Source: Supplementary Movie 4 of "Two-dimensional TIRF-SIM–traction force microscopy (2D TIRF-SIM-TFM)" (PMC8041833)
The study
The authors combine traction force microscopy, which reads cell forces from the movement of fluorescent beads on an elastic gel, with a fast super-resolution microscope (TIRF-SIM), and compare it with ordinary wide-field (WF) imaging in several cell types.

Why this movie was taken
It is the force analysis for living rat basophilic leukaemia (RBL) mast cells activated on a 10 kPa silicone gel coated with IgE, which binds their Fcε receptor, and with 40 nm red beads. The cell and beads are not shown; these are computed maps. Left column: TIRF-SIM; right column: WF, made by averaging the same raw frames. Top: lateral gel displacement (colour, 0–30 nm). Bottom: lateral stress (colour, 0–40 Pa). Dark blue is low, yellow is high; black arrows are the vector map. Displacement is measured between every other bead image (particle image velocimetry, 20-pixel windows), so maps are 8 s apart; printed clock 0 to 192 s. Scale bar 10 µm.

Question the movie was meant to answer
What displacement and stress, if any, can be detected in the gel during RBL cell activation, where and when, and how do the two imaging modes compare?

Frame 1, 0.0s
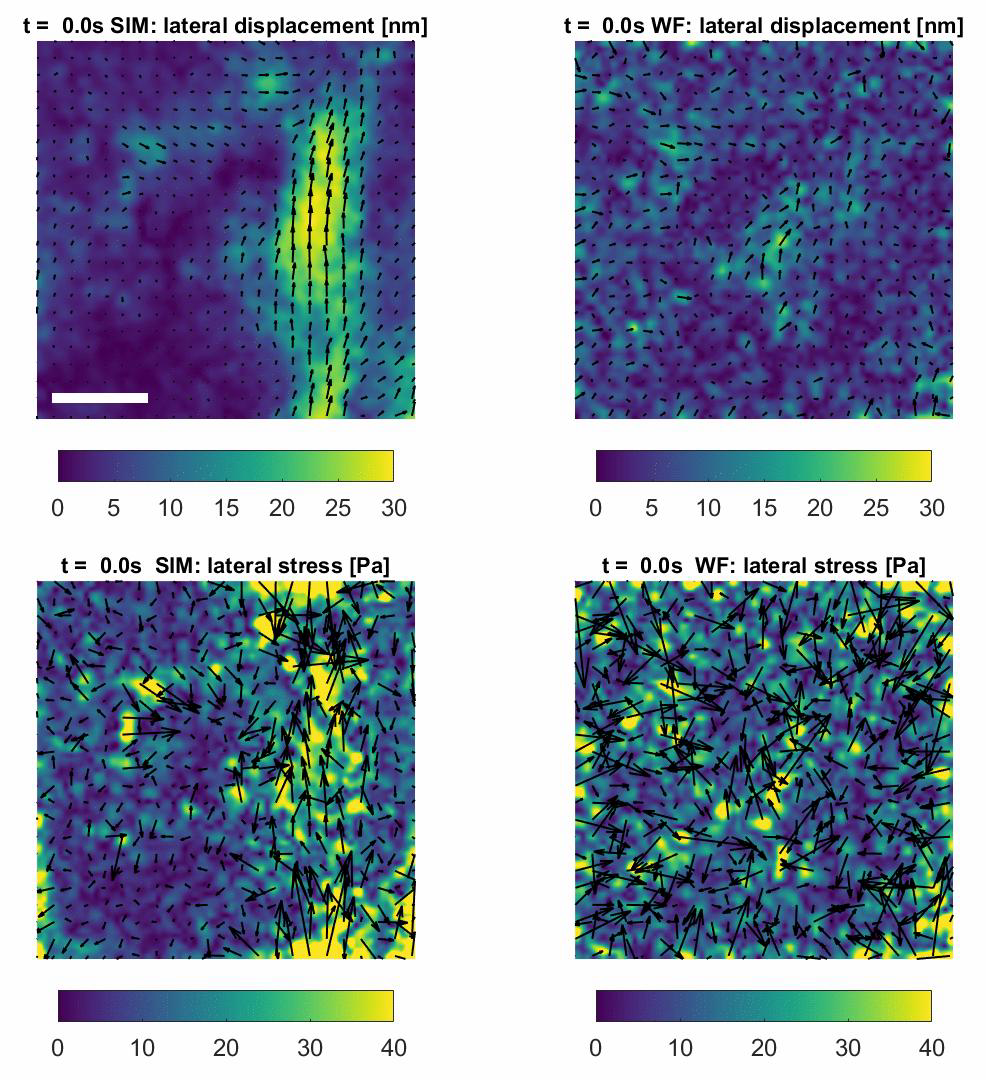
An RBL mast cell has already spread on a gel whose IgE coating binds its Fcε receptors: the authors' companion actin movie of this cell shows a contact lying wholly inside the field, with a thin outer lamella and a ring of bright actin clusters around an actin-poor centre. In earlier work RBL cells open such a centre after spreading, with myosin II sparse at that stage (PMC6405992), so the pulling force here could come from actin flow as much as from myosin. The maps show only gel, most likely as its offset from the movie's last bead image.

The best candidate for traction is a patch at upper left, under the thick actin between lamella and ring. Both modes show about 10–15 nm there, directed mainly toward the cell centre, as inward pulling would give. SIM also shows a long band reaching about 30 nm, but it runs past the cell's right edge onto bare gel, its vectors go one way, and WF from the same raw frames lacks it, so it is probably a reconstruction or alignment error. WF stress is scattered and disordered, so noise probably hides most forces of this size.

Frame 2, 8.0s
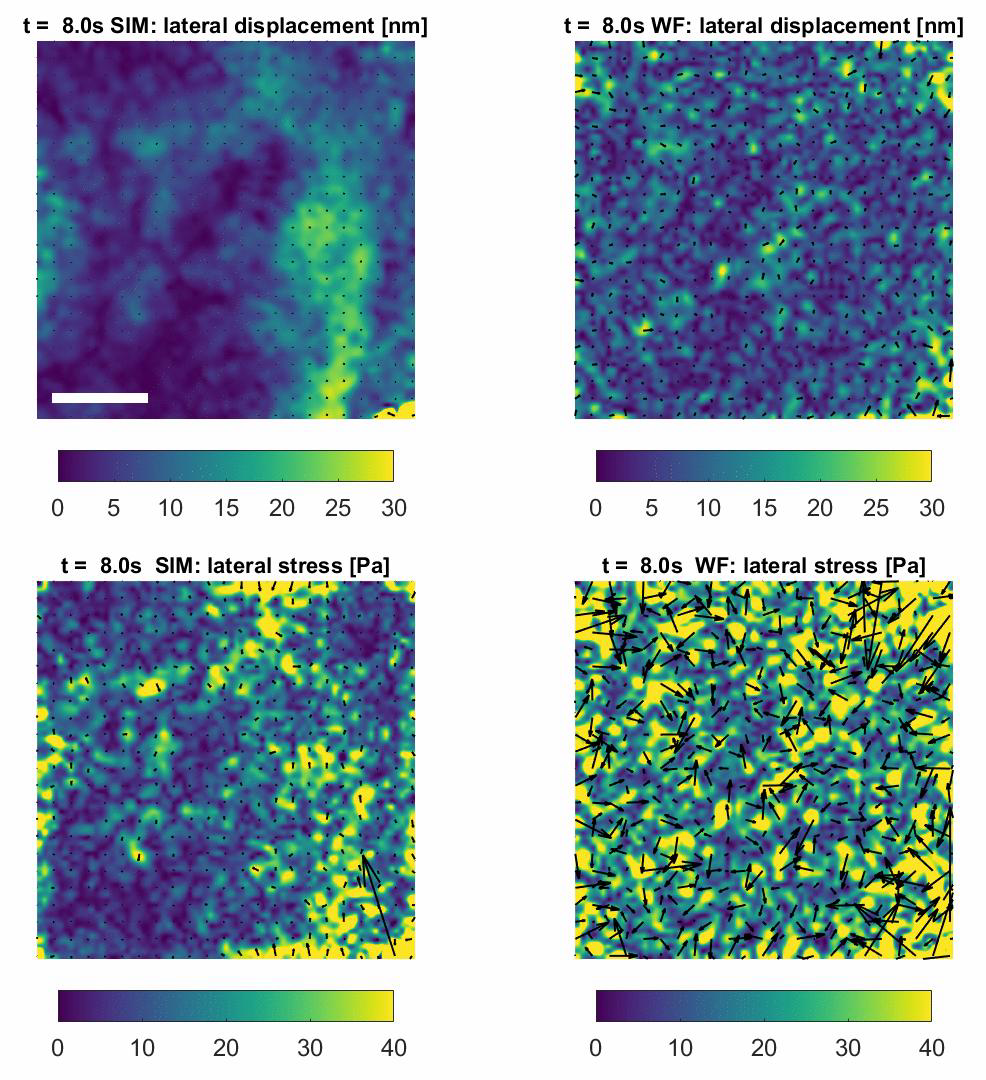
The mast cell shows no clear new contraction over these 8 s, but the gel under its thick upper-left actin stays displaced toward the cell centre. SIM still reaches about 15 nm and 40 Pa at that patch, and WF displacement there remains raised. If each map is read against the last bead image, as seems likely, an unchanged offset means that a contact may be holding its tension. Scattered SIM stress spots below it might be separate contacts, but they lack WF support and a shared inward direction.

The long SIM band has weakened to roughly 20–25 nm without moving far, and it still crosses from the cell's right margin to bare gel without WF support, so I still favour an error over traction. WF stress has risen across the whole field, most at the corners outside the cell, with disordered vectors. A cell would pull at discrete contacts beneath it, so this rise is probably bead-tracking noise amplified by the stress calculation. The shorter SIM arrows do not show relaxation, since an outlier in the lower-right corner probably reset their scale.

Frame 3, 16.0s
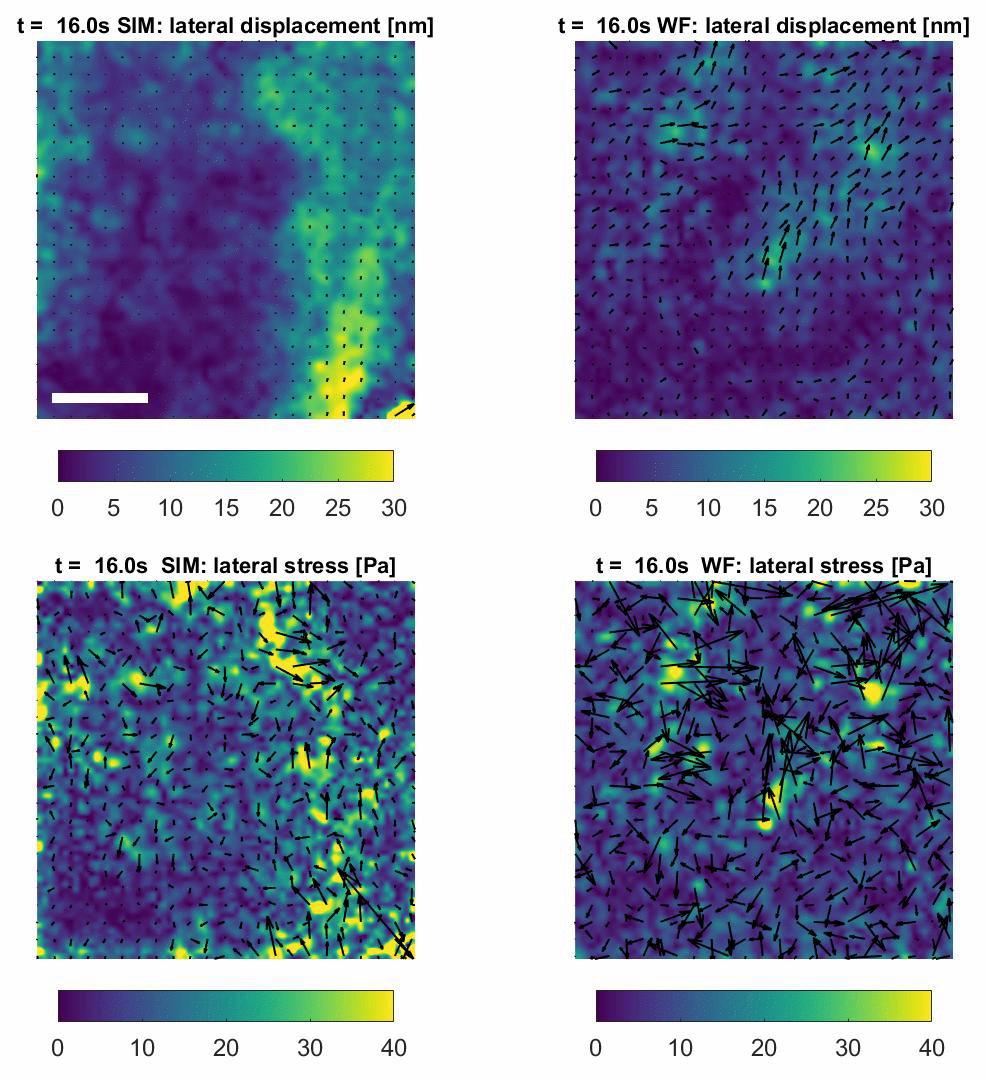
The mast cell now probably holds the gel under tension at a few discrete places. At upper left, both modes still show a stress spot of roughly 30–40 Pa, and WF displacement of about 10–15 nm points toward the cell centre. This offset has lasted through all three maps, which fits sustained pulling on a contact better than chance tracking error.

WF also reveals a patch reaching about 20 nm, with vectors pointing upward. In the companion actin movie it begins on the bright clusters of the ring's lower side, so the gel there is displaced inward, toward the actin-poor centre. The SIM map here lacks it, but the bead images behind this movie show the same upward shift in both modes, so it is probably a real offset. Another WF patch, at the cell's upper-right edge, moves up and outward and does not balance the others; shared drift remains possible there.

WF background stress has collapsed to roughly 10 Pa, too abruptly and widely for cell relaxation, which supports reading the earlier rise as noise. The SIM band has strengthened at its lower end, over bare gel, and remains a probable error.

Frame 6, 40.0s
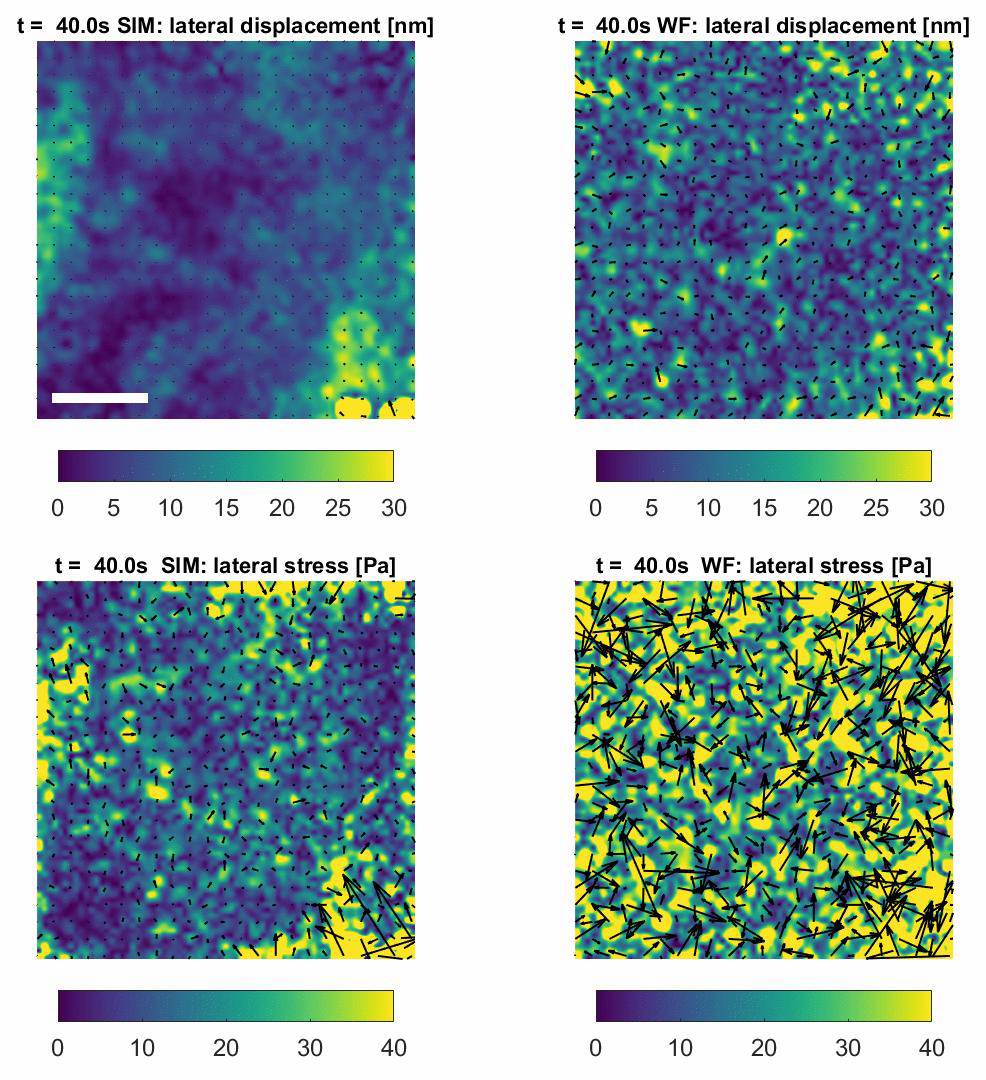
The mast cell shows no build-up of traction here; it more probably keeps a weak, steady grip. The most persistent site is the lower side of the actin ring, where WF gel stays displaced upward, toward the actin-poor centre, by up to about 20 nm at 24 and 32 s, while coordinated motion around it fades. The fading surroundings argue against shared drift and fit tension held on contacts near the ring. The SIM map does not pick this patch out, although bead shifts in both modes agree on its direction. The upper-left offset dips in both modes at 32 s and is back by 40 s in SIM, so that contact has not clearly let go.

At 40 s WF stress jumps beyond 40 Pa almost everywhere with disordered vectors, as at 8 s. The wide-field beads are also less sharp at 40 s than at 24–32 s, so blurred beads probably spoil the tracking. The SIM band fades to about 10–15 nm except near the lower right, while the left edge rises to roughly 20–25 nm. Both lie largely over gel outside the cell and lack WF support, so they still suggest reconstruction or alignment error.

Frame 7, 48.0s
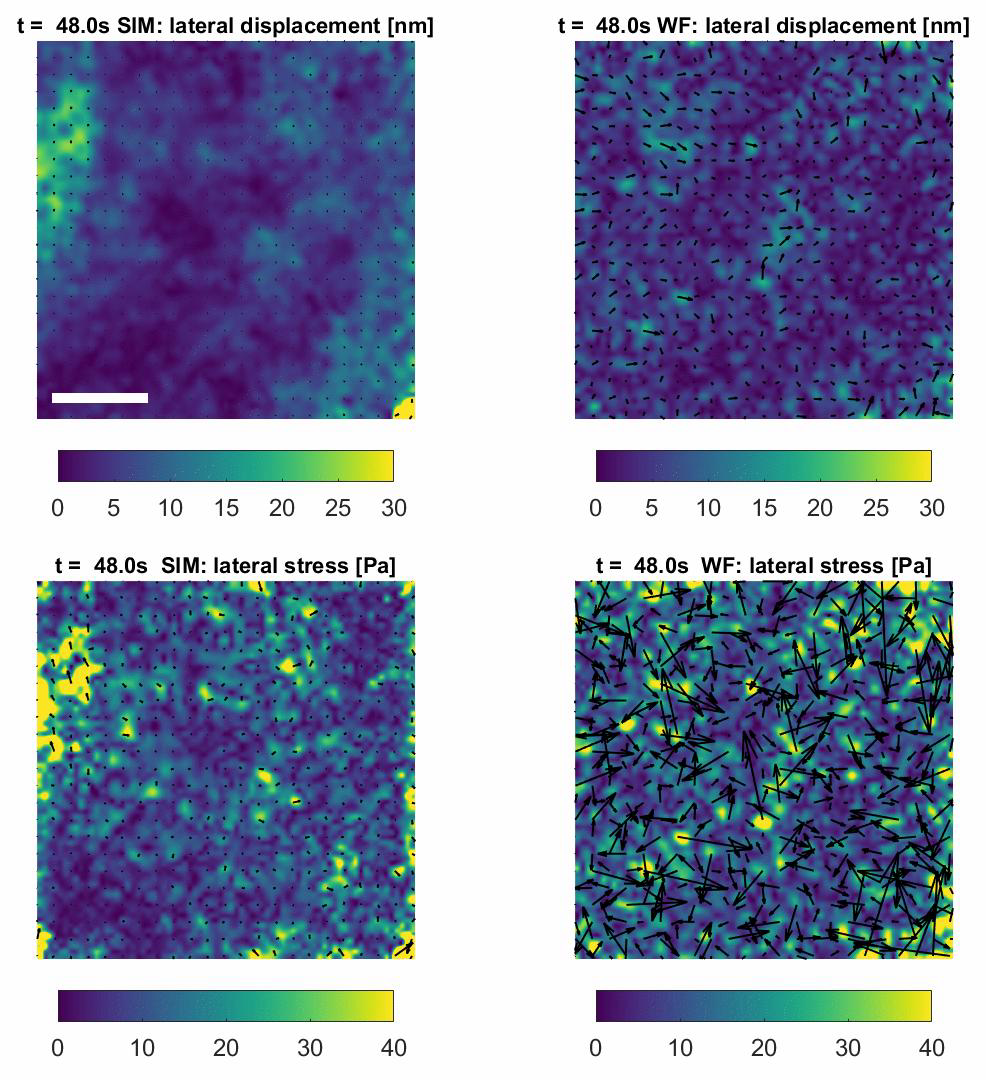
The mast cell probably still holds the gel at the same two places, and both become readable again once WF noise drops. In WF the upper-left gel is displaced by roughly 10–15 nm, mostly toward the cell centre, while the patch on the lower side of the actin ring still points upward, also inward. Their return to the same places after the noisy 40 s map argues against random tracking error. Two separate sites both displaced toward the middle of the contact fit a weak inward pull by the actin network, though they do not show which motor or receptor carries it.

SIM shows about 10 nm at upper left and a faint patch near the centre, a few micrometres to the side of the WF one, so the maps support that second pull only loosely.

WF stress falls from above 40 Pa almost everywhere to scattered spots, again too widely for relaxation. SIM stress largely clears at lower right, yet its left-edge patch persists at 20–25 nm. Much of that patch lies over bare gel beyond the lamella, and WF lacks it, so it remains a probable error.

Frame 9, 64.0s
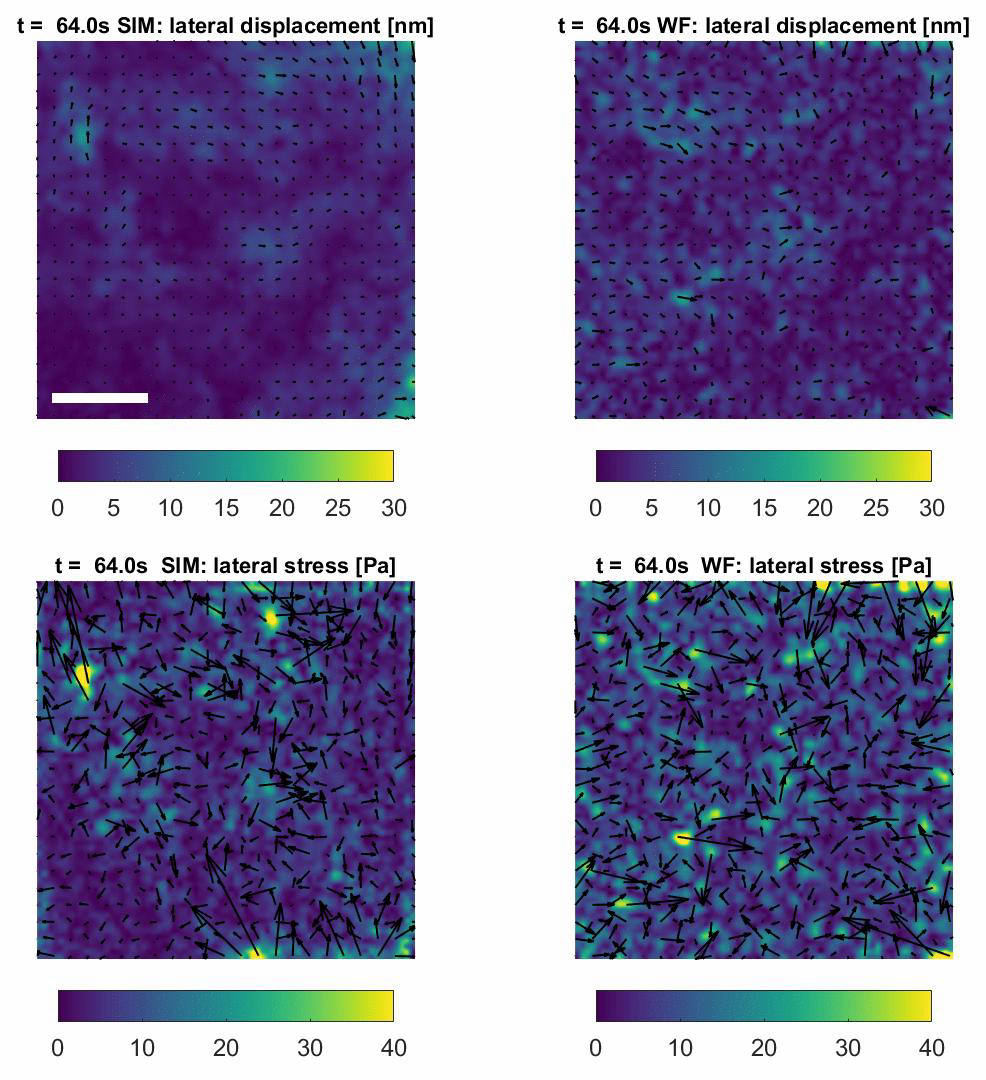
The mast cell probably eases its inward grip on the gel over these 16 s. At 56 s the WF patch on the lower side of the actin ring still points upward, toward the actin-poor centre, together with an upward-moving patch at the cell's upper-right edge like that at 16 s. By 64 s both have largely faded. The upper-left gel still lies toward the centre in both modes, but by roughly 8–10 nm rather than about 15. Because the maps most likely show each image's offset from the last one, this decline fits contacts slowly losing tension, or the actin network shifting its load. Gradual drift toward the state of that last image would look similar.

The gel near the inner right side of the ring is displaced about 10 nm, mostly rightward, in both modes and within a couple of micrometres, without a clear opposing pull.

SIM's left-edge displacement collapses within 8 s to one small spot at the tip of the lamella, without WF support, which fits a clearing error better than relaxation. A WF spot below and left of centre has no SIM partner.

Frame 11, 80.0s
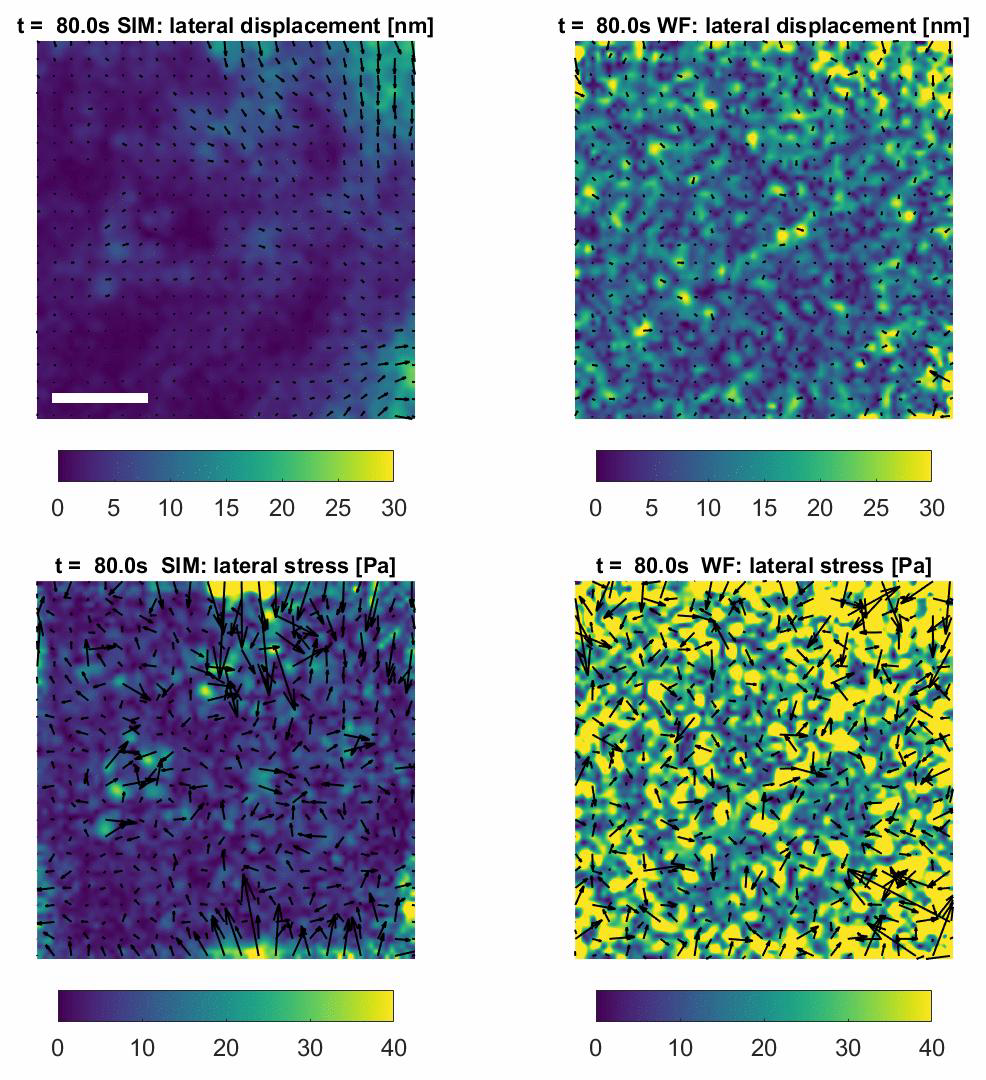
The mast cell now probably squeezes the gel across the left side of its actin ring. Through 72 and 80 s, SIM stress spots of about 30 Pa stay in place there. Those under the outer lamella point rightward, into the cell, while vectors around a spot on the ring's inner edge, about 5 µm away, point mostly leftward, out of the actin-poor centre. This is the opposing pair that a small contractile unit would make, with the cell's brightest actin between its ends. The gel is displaced the same two ways in bead images of both modes, which weakens a SIM-only error, although displacements are only about 5–10 nm and myosin II was not imaged.

Near the centre, gel remains displaced rightward in both modes by under about 10 nm. The WF spot below and left of centre persists without a SIM match.

WF noise builds until stress exceeds 40 Pa across much of the field, as the wide-field beads lose sharpness; SIM from the same raw frames remains mostly dark. SIM stress pointing inward from the top and bottom edges resembles contraction but is probably a boundary error, since the patches touch opposite edges in nearly the same column.

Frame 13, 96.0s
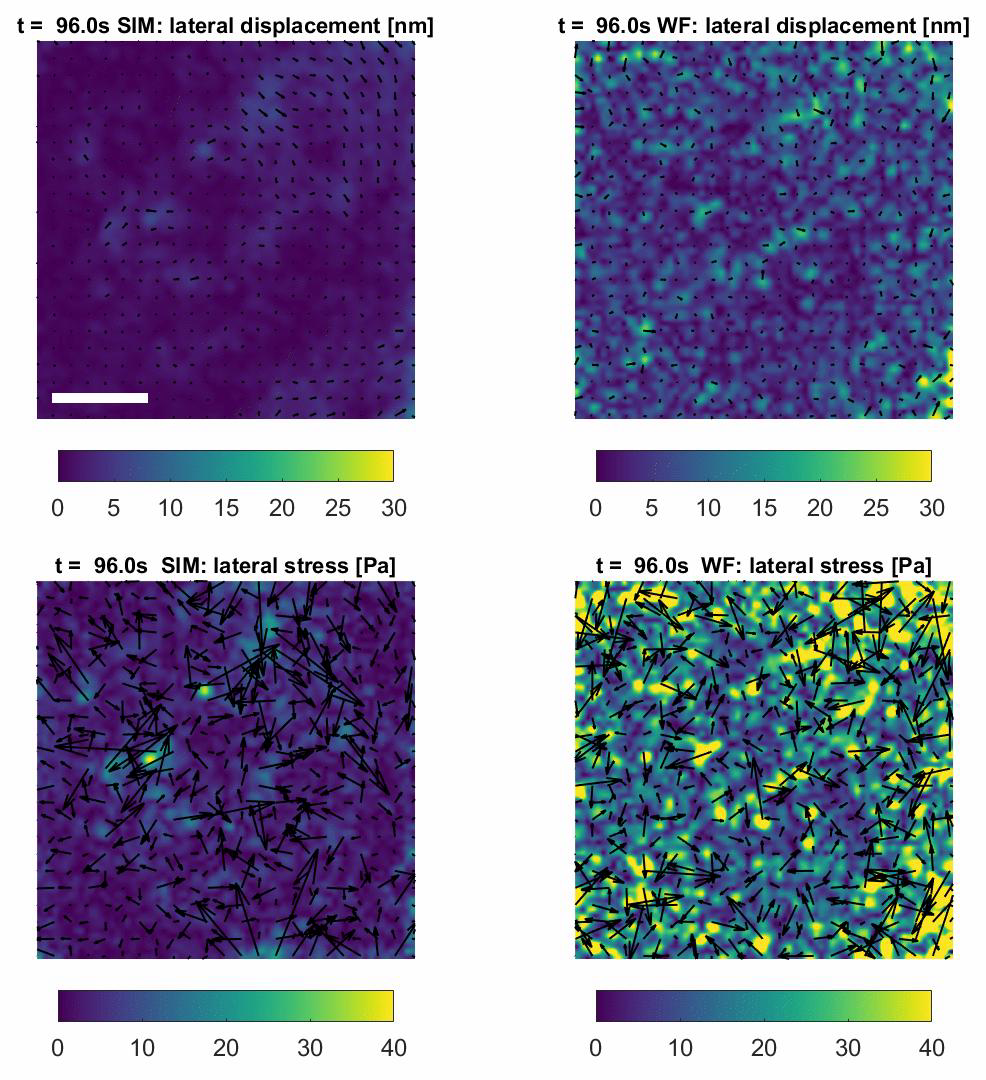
The mast cell now shows its left-hand pull mainly at the inner edge of the actin ring. That SIM stress spot narrows and nears 40 Pa by 96 s, while the spots under the outer lamella fade. WF shows raised displacement and stress within a couple of micrometres, giving the inner site its best agreement between the maps so far. SIM vectors around it point left, outward from the actin-poor centre, as they already did at 80 s. The gel has therefore not recoiled or reversed: the inner end of the opposing pair persists while its outer end weakens. Pulling on one side of the ring with the balancing force spread more thinly would look like this, though a fixed tracking error is not fully excluded.

A second SIM spot, above centre, stays in place through all three maps and lies on the upper side of the ring, so it could be a separate contact, but WF lacks a clear match.

The top and bottom edge patches persist at 88 s and nearly vanish together at 96 s, as WF noise drops, which suggests a shared imaging disturbance clearing. Longer SIM arrows probably reflect rescaling, not stronger traction.

